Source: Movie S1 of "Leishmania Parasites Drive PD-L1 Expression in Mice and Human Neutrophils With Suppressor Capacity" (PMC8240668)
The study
The authors examine whether neutrophils carry PD-L1, a surface ligand that can suppress T cells, when exposed to Leishmania parasites. They use mouse and human neutrophils in culture, infected mouse tissue and human skin biopsies.

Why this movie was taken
It is part of the intravital confocal imaging of the ear of living, anaesthetised BALB/c mice, here infected in the ear with Leishmania amazonensis promastigotes for 1 h. Anti-Ly6G-FITC (neutrophils) and anti-PD-L1-APC were injected into the ear; the methods give 2 h between antibody injection and anaesthesia for imaging. The colour key is not stated; green is presumably Ly6G-FITC and red PD-L1-APC. The parasites are not described as labelled. Skin hairs are autofluorescent, so not all signal is antibody. White arrows, fixed in the frame, point to circulating neutrophils according to the caption. Single panel, 10x objective; printed clock runs from 0 to 9 min 57 s. Scale bar 130 µm.

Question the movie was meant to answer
Do neutrophils in the blood vessels of the infected ear carry PD-L1 or not?

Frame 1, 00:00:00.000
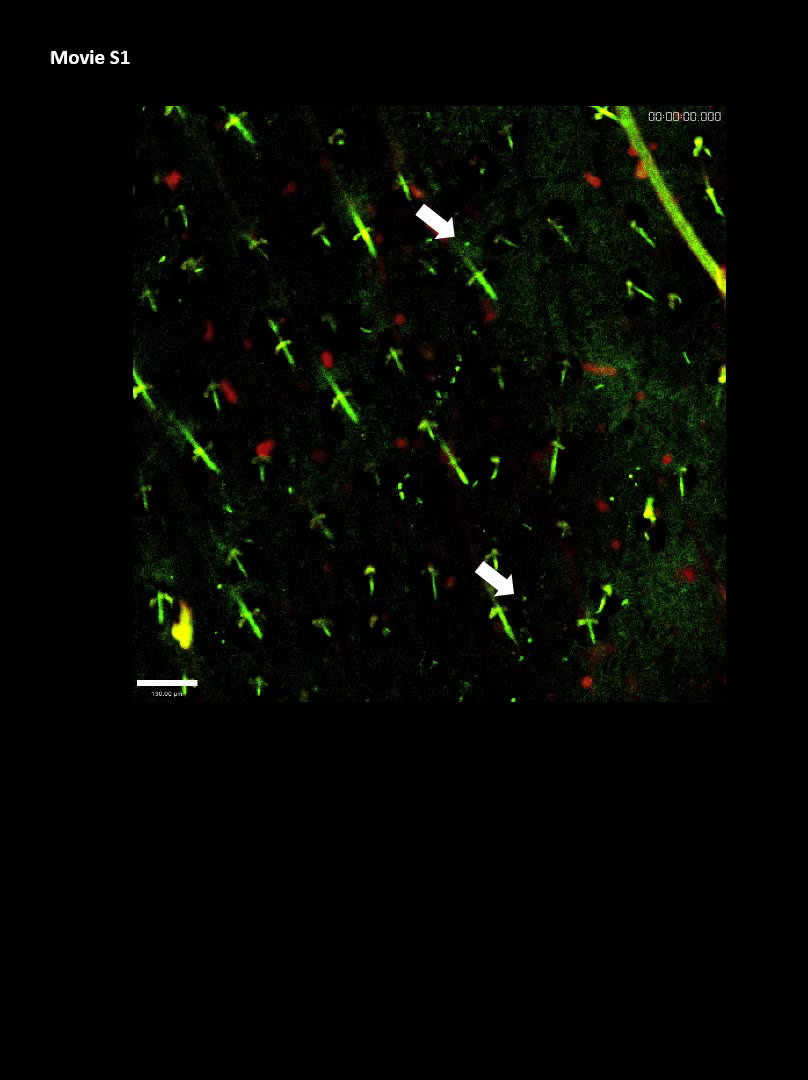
This is the skin of a living mouse ear, a thin sheet of hair follicles and dermis fed by capillaries and venules. Neutrophils normally pass through these vessels in the blood. When parasites are deposited and tissue is damaged, endothelium and resident cells display adhesion molecules and chemoattractants that make neutrophils roll, arrest and crawl out. PD-L1 on a neutrophil could engage PD-1 on T cells and restrain them, so the experiment asks whether neutrophils still inside vessels already carry it early in *Leishmania* infection. That is nominally 1 h, but perhaps about 3 h by the time of imaging if the wait after antibody injection is added.

The regularly spaced, cross-shaped rods and the long thick shaft are autofluorescent hairs and follicle openings, not labelled cells. Better neutrophil candidates are the compact bodies of roughly 10 µm, presumably Ly6G-positive, including a few near the arrow tips and a short chain mid-field that may follow a vessel. Most show little obvious PD-L1 signal here. The presumed PD-L1 signal lies mainly in separate bodies, many 20–40 µm long and so large for single neutrophils; they could be other skin cells, cell clusters or follicle-associated structures. Vessel walls are unlabelled and the parasites are not identifiable, so one still frame cannot show which cells are circulating. Movement along a consistent path would.

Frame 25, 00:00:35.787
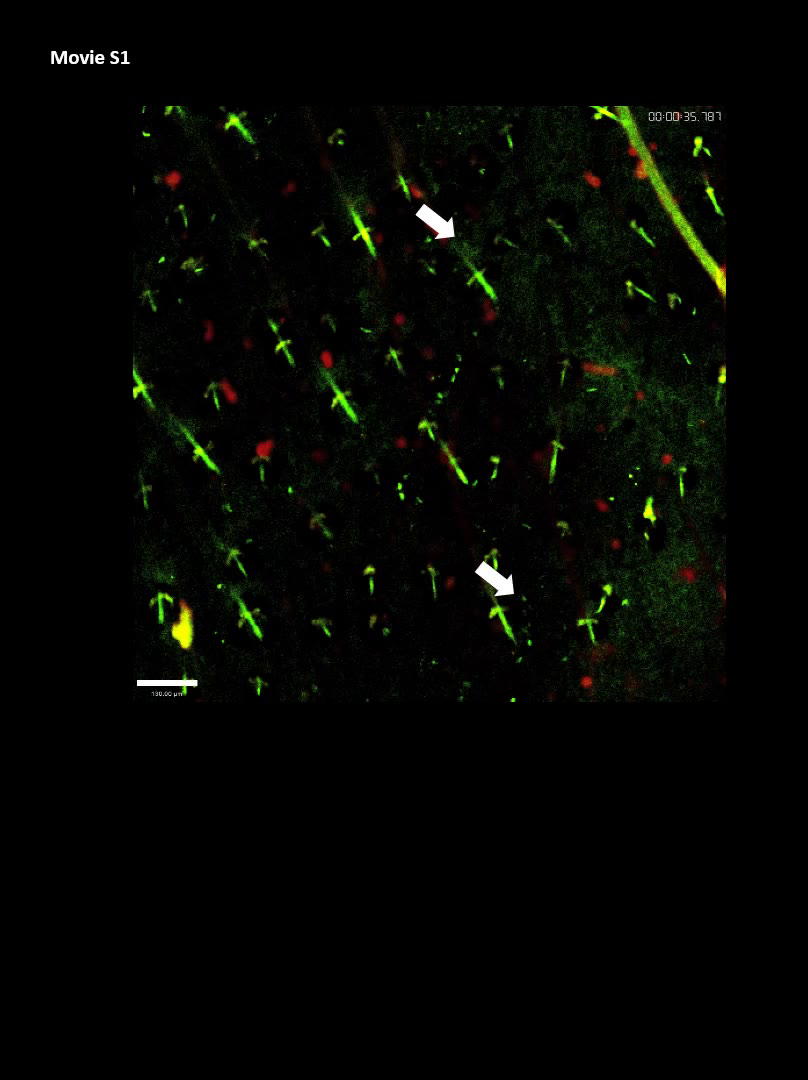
A presumed neutrophil is travelling past the upper arrow, as a cell carried slowly through a narrow vessel would. The compact Ly6G-positive body at the arrow tip glides about 45 µm along a gentle curve in the first 15 s, near 3 µm/s, and is lost by about 0:17. Red cells in normal ear capillaries and venules have been timed at up to 100 µm/s (PMC6048163), so this cell is far slower than free blood. Contact with endothelium or squeezing through a capillary could hold it back.

Other bodies flash up in a single scan, including below the thick hair, which suits cells moving too fast to be caught twice, although a brief excursion through the focal plane would look the same. The mid-field chain, by contrast, largely holds its position for 36 s. If these are neutrophils, they are probably arrested, stalled in a narrow vessel or already in the tissue.

The larger presumed PD-L1 bodies stay fixed, making circulating cells an unlikely source. The gliding cell was caught in several scans and shows no obvious PD-L1 signal, which is better evidence than the single-scan bodies can give.

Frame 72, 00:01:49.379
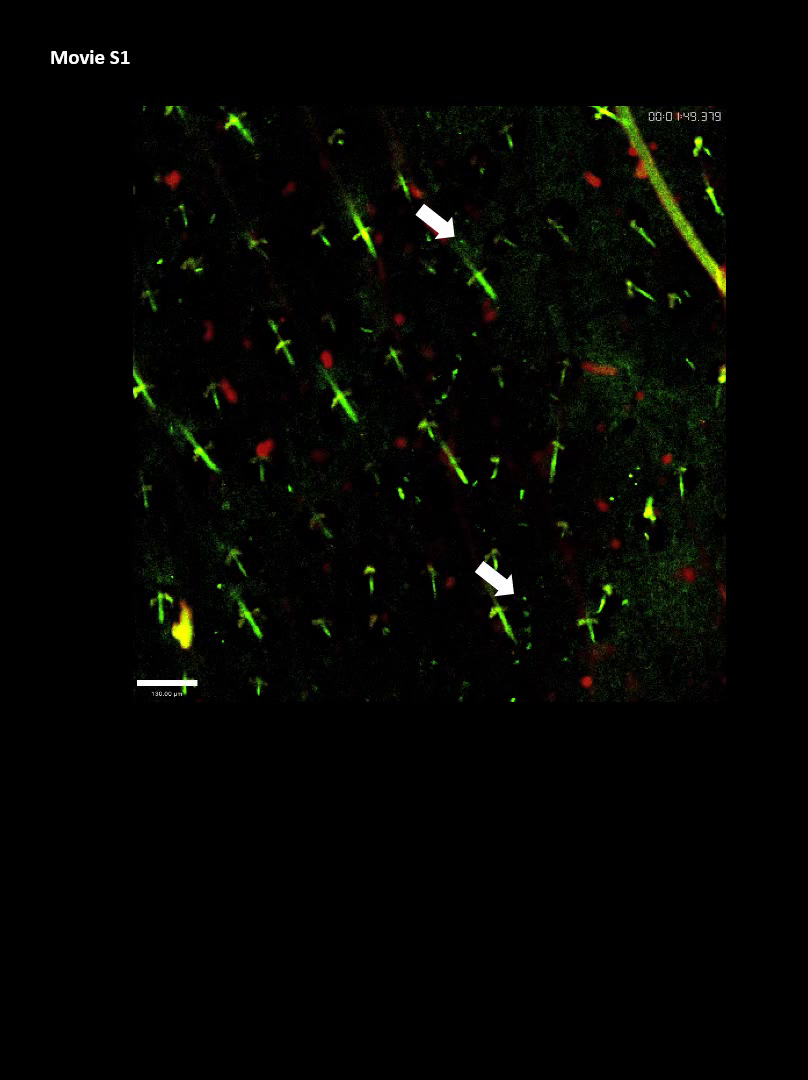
Some presumed Ly6G-positive cells linger and then shift, an intermediate behaviour between free flow and firm arrest. A bright, elongated body arrives between the mid-field hairs and the lower arrow at about 0:49, settles within a few seconds, and has crept only about 7 µm by 1:49. A fainter streak already lies roughly 70 µm ahead of it, toward the lower arrow. The streak beneath the rod-like PD-L1 structure, present from the start, slides about 40 µm along a curved course and is last seen at about 1:43. Free-flowing cells would normally clear such distances in about a second, so slow crawling along endothelium or temporary lodging in a capillary is more likely. The hairs and PD-L1 bodies stay in register, so drift of the tissue is not the cause.

The mid-field chain keeps its line while its individual bodies change spacing and partly run together, which suggests cells sharing a narrow vessel and moving or replacing one another along it. No parent vessel is visible to confirm this.

The larger PD-L1 bodies remain fixed, and the shifting bodies still show no clear PD-L1 signal. The two signals therefore appear largely separate, which does not exclude low PD-L1 on neutrophils.

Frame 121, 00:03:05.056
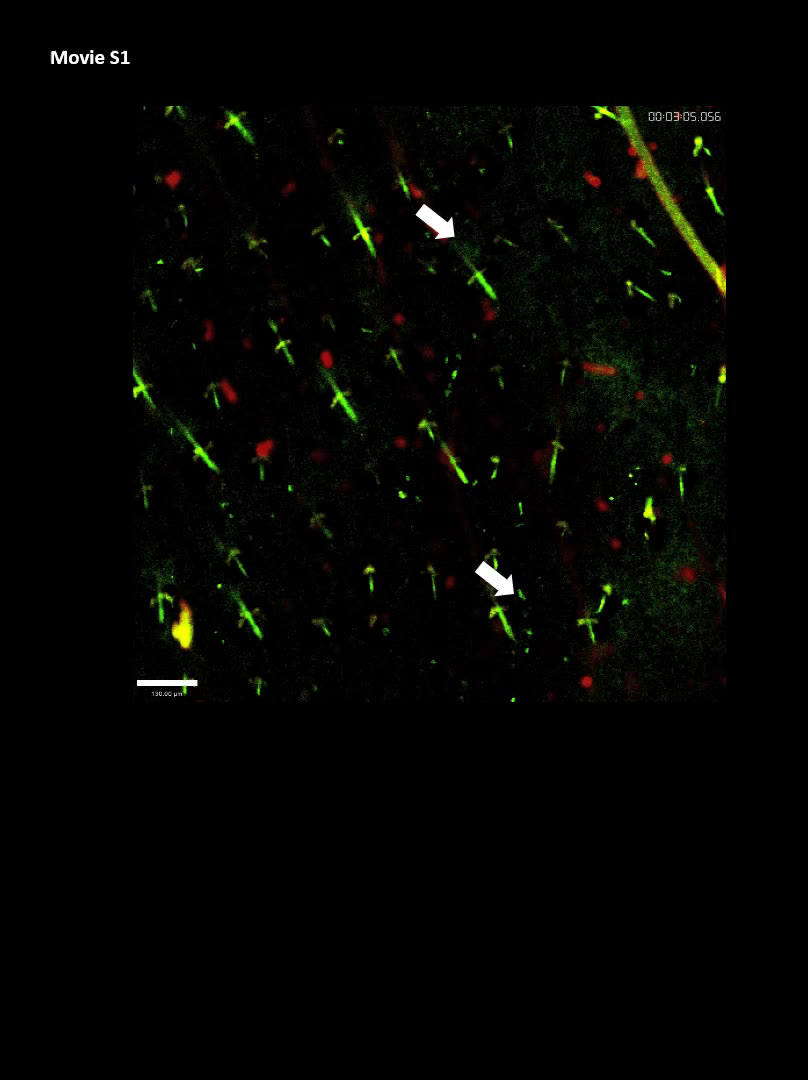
One presumed Ly6G-positive cell now behaves like a neutrophil crawling or squeezing along a narrow vessel. The elongated body between the mid-field hairs and the lower arrow creeps only about 7 µm until 2:25, then covers another 20–25 µm by 3:05, about half a micrometre per second and far slower than blood flow. It lengthens from about 25 to over 30 µm as it speeds up, which fits a cell drawn out in a capillary, although no wall is visible. The fainter streak ahead of it has not moved away and now lies just beyond its leading end.

At the lower arrow itself a bright body arrives by about 2:50 and has moved to the tip by 3:05, so the arrow does mark a route cells use. Another compact body appears near the thick hair at about 1:55 and shifts only slightly by 3:05, so it has probably lodged or adhered rather than passed through. The mid-field chain keeps rearranging along the same line, which supports a shared channel with halting traffic.

None of these bodies shows clear PD-L1 signal, and the large PD-L1 bodies remain fixed. Slow or stopped cells give the scanner repeated looks, so brief exposure explains this absence less well, but dim PD-L1 remains possible.

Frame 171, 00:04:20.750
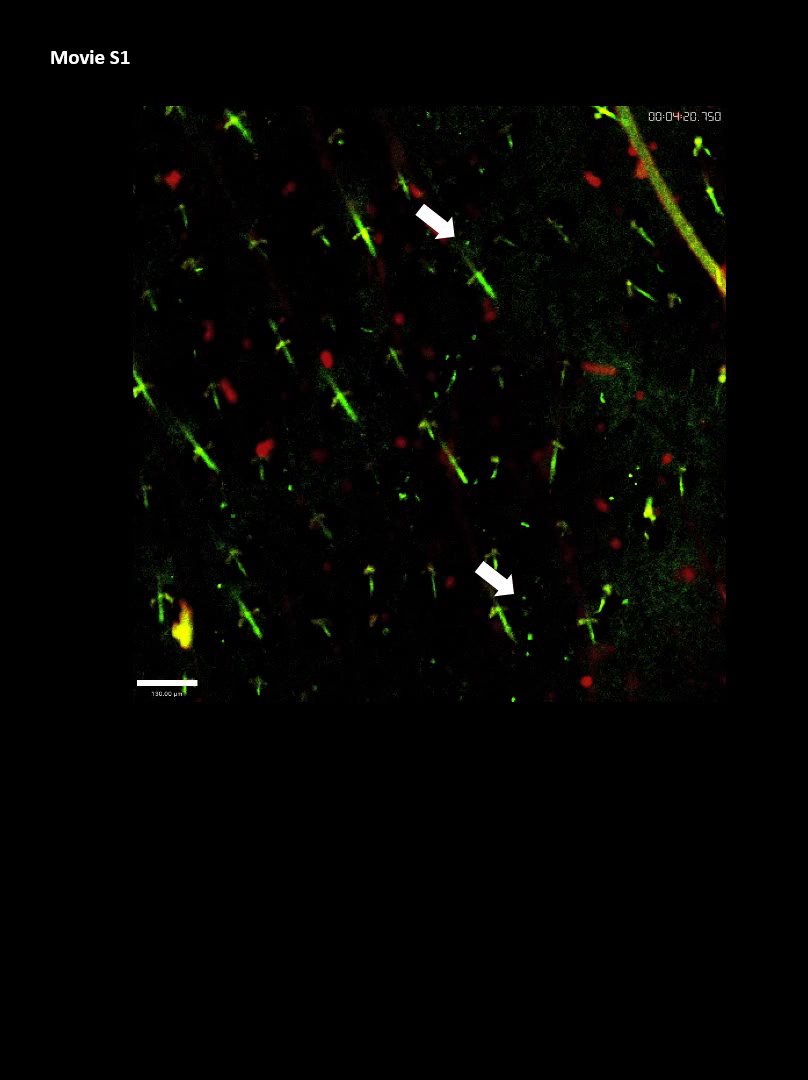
A creeping neutrophil now breaks loose, and its path forks. The presumed Ly6G-positive body approaching the lower arrow covers about 30 µm in roughly 3 s at 3:06–3:09, near 10 µm/s and too fast for crawling, so blood pressure probably pushed it through a tight segment. It lands where the faint streak had lain since the start. At that same moment the streak disappears and a compact body appears about 35 µm away down another limb, then dims over the next half minute; a second cell displaced at a capillary branch is the simplest reading. The first cell turns obliquely into the other limb, advances about 10 µm near 3:30, and slips back a similar distance by 4:18, so it is not firmly anchored.

A crescent-shaped body appears just below the rod-like PD-L1 structure at 3:30 and stays about 50 s, so it was probably carried in and held. The cell near the thick hair shifts by about one cell diameter. From about 4:07 a new cell glides to the upper arrow tip, entering the course the first one took at the start.

The halted cells show no clear PD-L1 signal even after many scans, while the PD-L1 rod beside the crescent-shaped body stays fixed and separate. Proximity to that rod is not evidence that the neutrophil carries PD-L1.

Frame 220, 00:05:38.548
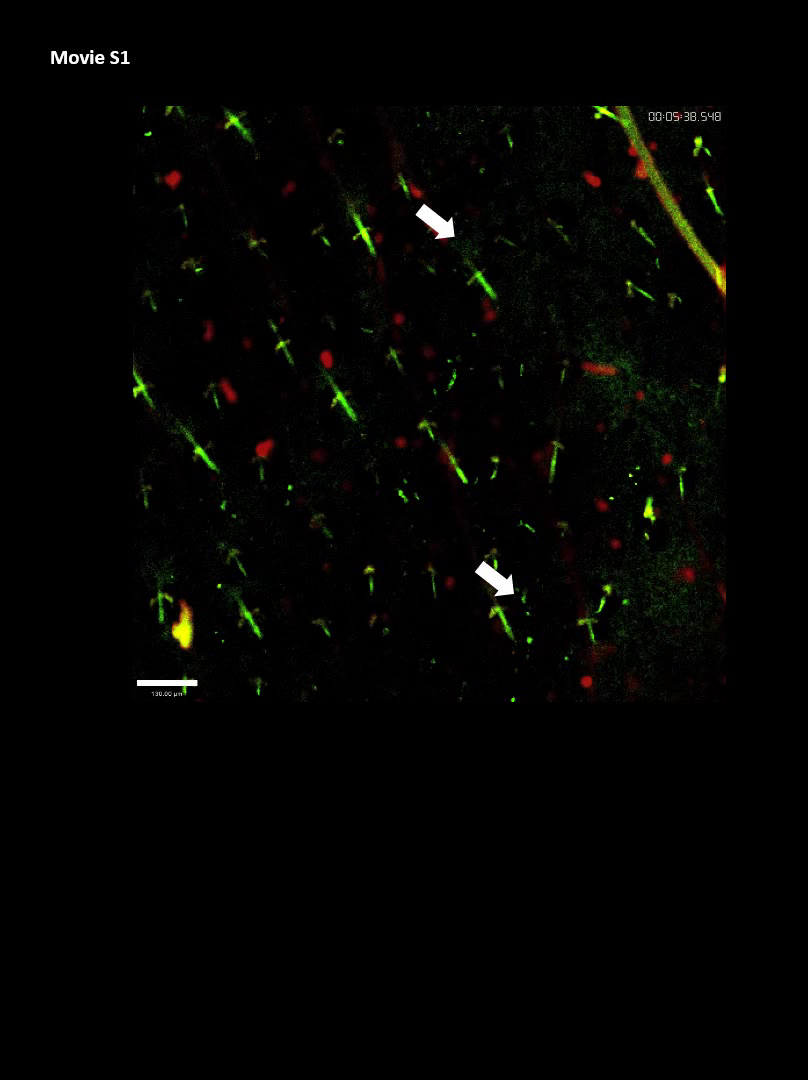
Held neutrophils now move on, and later cells take the same routes as earlier ones, which is what a fixed vessel bed would impose. The crescent-shaped Ly6G-positive body below the PD-L1 rod stays until 5:16, turns nearly parallel to the rod, then from 5:27 to 5:32 slides more than 40 µm and is gone. It leaves along the curve that the earlier streak followed, so departure along a vessel is a better reading than loss of focus.

A second, dimmer body appears at about 5:00 where the first mover toward the lower arrow had paused. From 5:08 to 5:15 it runs down the same line and meets the oblique body at the fork, making one shape about 40 µm long. By 5:35 they have parted, leaving a faint spot at the fork, while the oblique body has crept about 13 µm since 4:20. The longer shape seen here was therefore two cells touching, not one stretching.

The cell past the upper arrow is followed to about 4:36, again some 45 µm along the earlier course. Beyond the lower arrow tip, small bodies begin to string out from 5:32.

None of these cells shows clear PD-L1 signal, including the departing one in either shape, and the rod remains after it leaves. This strengthens the view that the two are separate structures.

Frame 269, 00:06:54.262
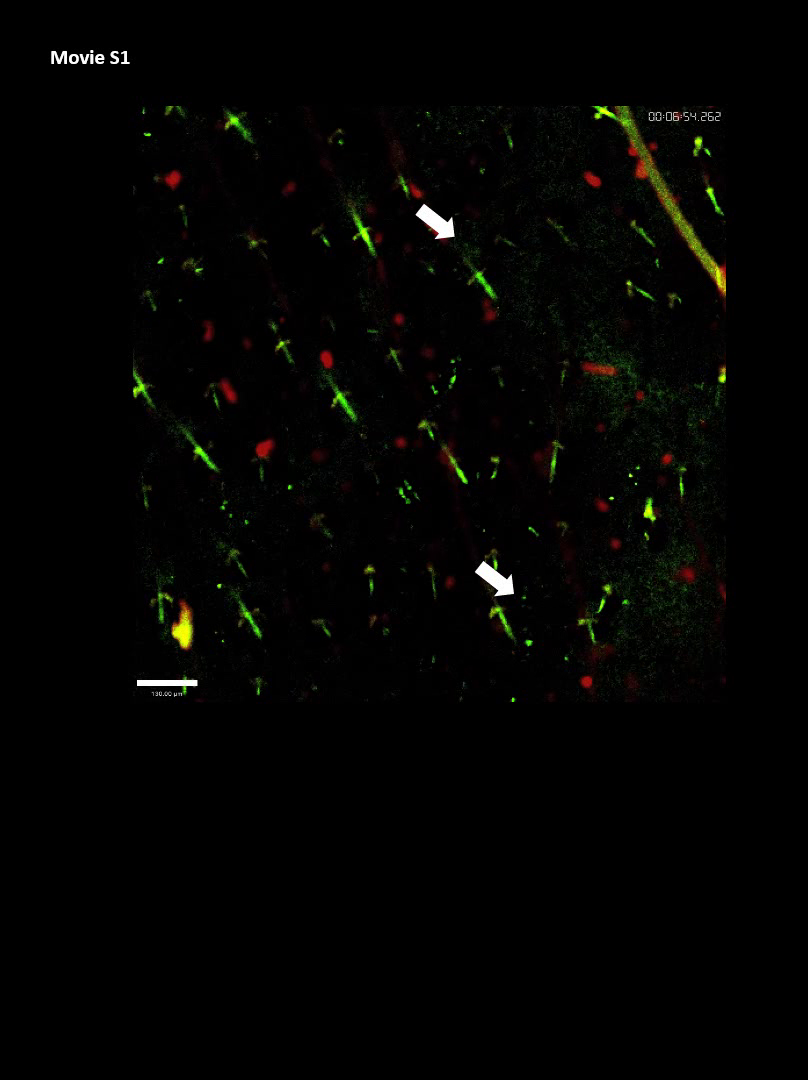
The neutrophil population now shows mostly slow creeping, with a few cells passing through. The presumed Ly6G-positive body above the lower arrow keeps its narrow, oblique form and creeps about 10 µm along its own long axis in 76 s, some 8 µm/min. Such a pace suits crawling; neutrophils crawl at about 4–6 µm/min inside lymphatics, for example (PMC5347029). A cell wedged in a capillary and nudged by pressure would also do this.

Below the lower arrow tip a small body detaches at about 6:05 and travels some 30 µm down the line in 14 s; after that the string thins out, while one larger body beyond it stays held. Another small body appears under the PD-L1 rod from 6:25 to 6:43, at the bend where the crescent-shaped cell had sat, and is gone. The compact group left of the mid-field hairs mainly stretches and shifts, and one small body joins its upper end by 6:54.

None of these bodies gains clear PD-L1 signal. The strongest overlap of the two signals is in a fixed mass about 100 µm long near the scale bar, too large for one neutrophil and possibly autofluorescent, so it does not show PD-L1 on circulating cells.

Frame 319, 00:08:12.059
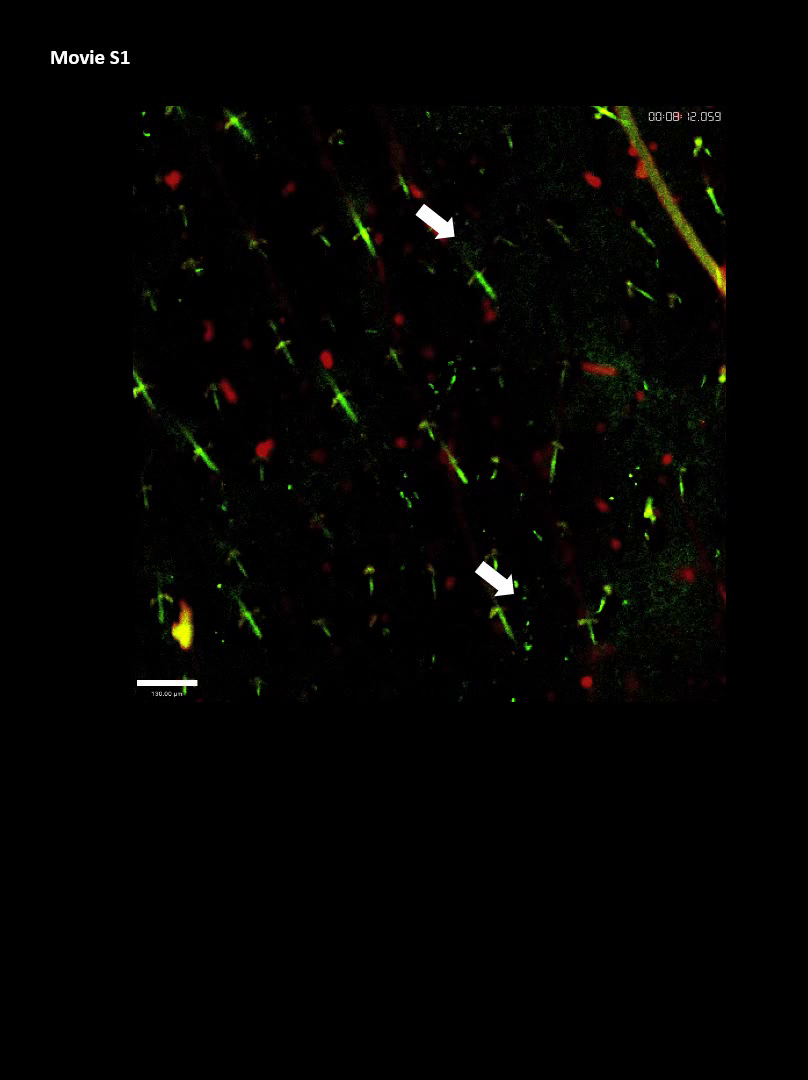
Presumed Ly6G-positive cells are still arriving in the imaged tissue, while others creep or stay lodged. A third cell glides past the upper arrow from about 7:23, again from the tip along the course used by the first two. A bright, angular body shows in a single scan at 7:32 in the gap left of the large bright mass on that side; about 3 s later a smaller body lies some 20 µm away, and then nothing. That suits a cell caught in transit, perhaps deforming at a corner.

Under the PD-L1 rod two bodies appear at about 7:40. The larger leaps about 70 µm between successive scans, near 35 µm/s if it is one cell, then settles just beyond the rod's end by 7:49 and is still there at 8:12. Flow at that speed followed by a sudden stop fits blood carrying a cell into a tight or adhesive segment.

Near the lower arrow a bright body returns to the tip by 7:44 and another lodges farther down the line by 7:58, so earlier thinning was local turnover rather than lasting clearance. The oblique body above advances only about 14 µm, and the group left of the mid-field hairs keeps rearranging.

The new arrivals show no clear PD-L1 signal of their own. The smaller body briefly overlies the edge of the rod, where the two signals mix, but the rod is unchanged once it has gone.

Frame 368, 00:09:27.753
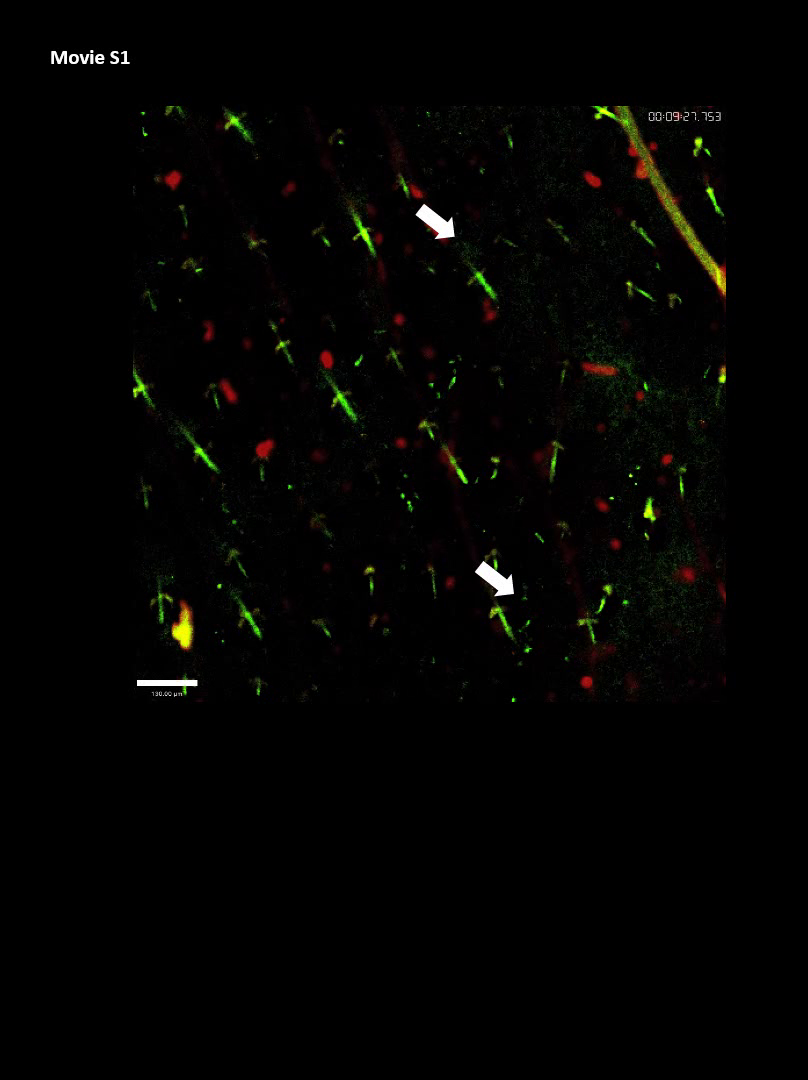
The imaged vessels now hold a mixed population: some presumed neutrophils stay nearly arrested while others come and go around them. The oblique Ly6G-positive body above the lower arrow shifts by only about 5 µm in 76 s, so its creep has all but stopped. The cell beyond the end of the PD-L1 rod also stays put. In contrast, an elongated body appears between one scan and the next at about 8:42, between the oval PD-L1 body and the follicle beside it, and is still there at 9:27, so it was probably carried in and lodged at once. Below the lower arrow another small body comes down the line from about 8:52 and by 9:23 has closed up with the one lodged there, supporting repeated local turnover.

The new cell and the long-held cells still show no clear PD-L1 signal, and the large PD-L1 bodies remain fixed. The cells' Ly6G label shows that one antibody injected into the ear reached them, but not that anti-PD-L1 did so equally well, and sparse PD-L1 could still fall below detection.

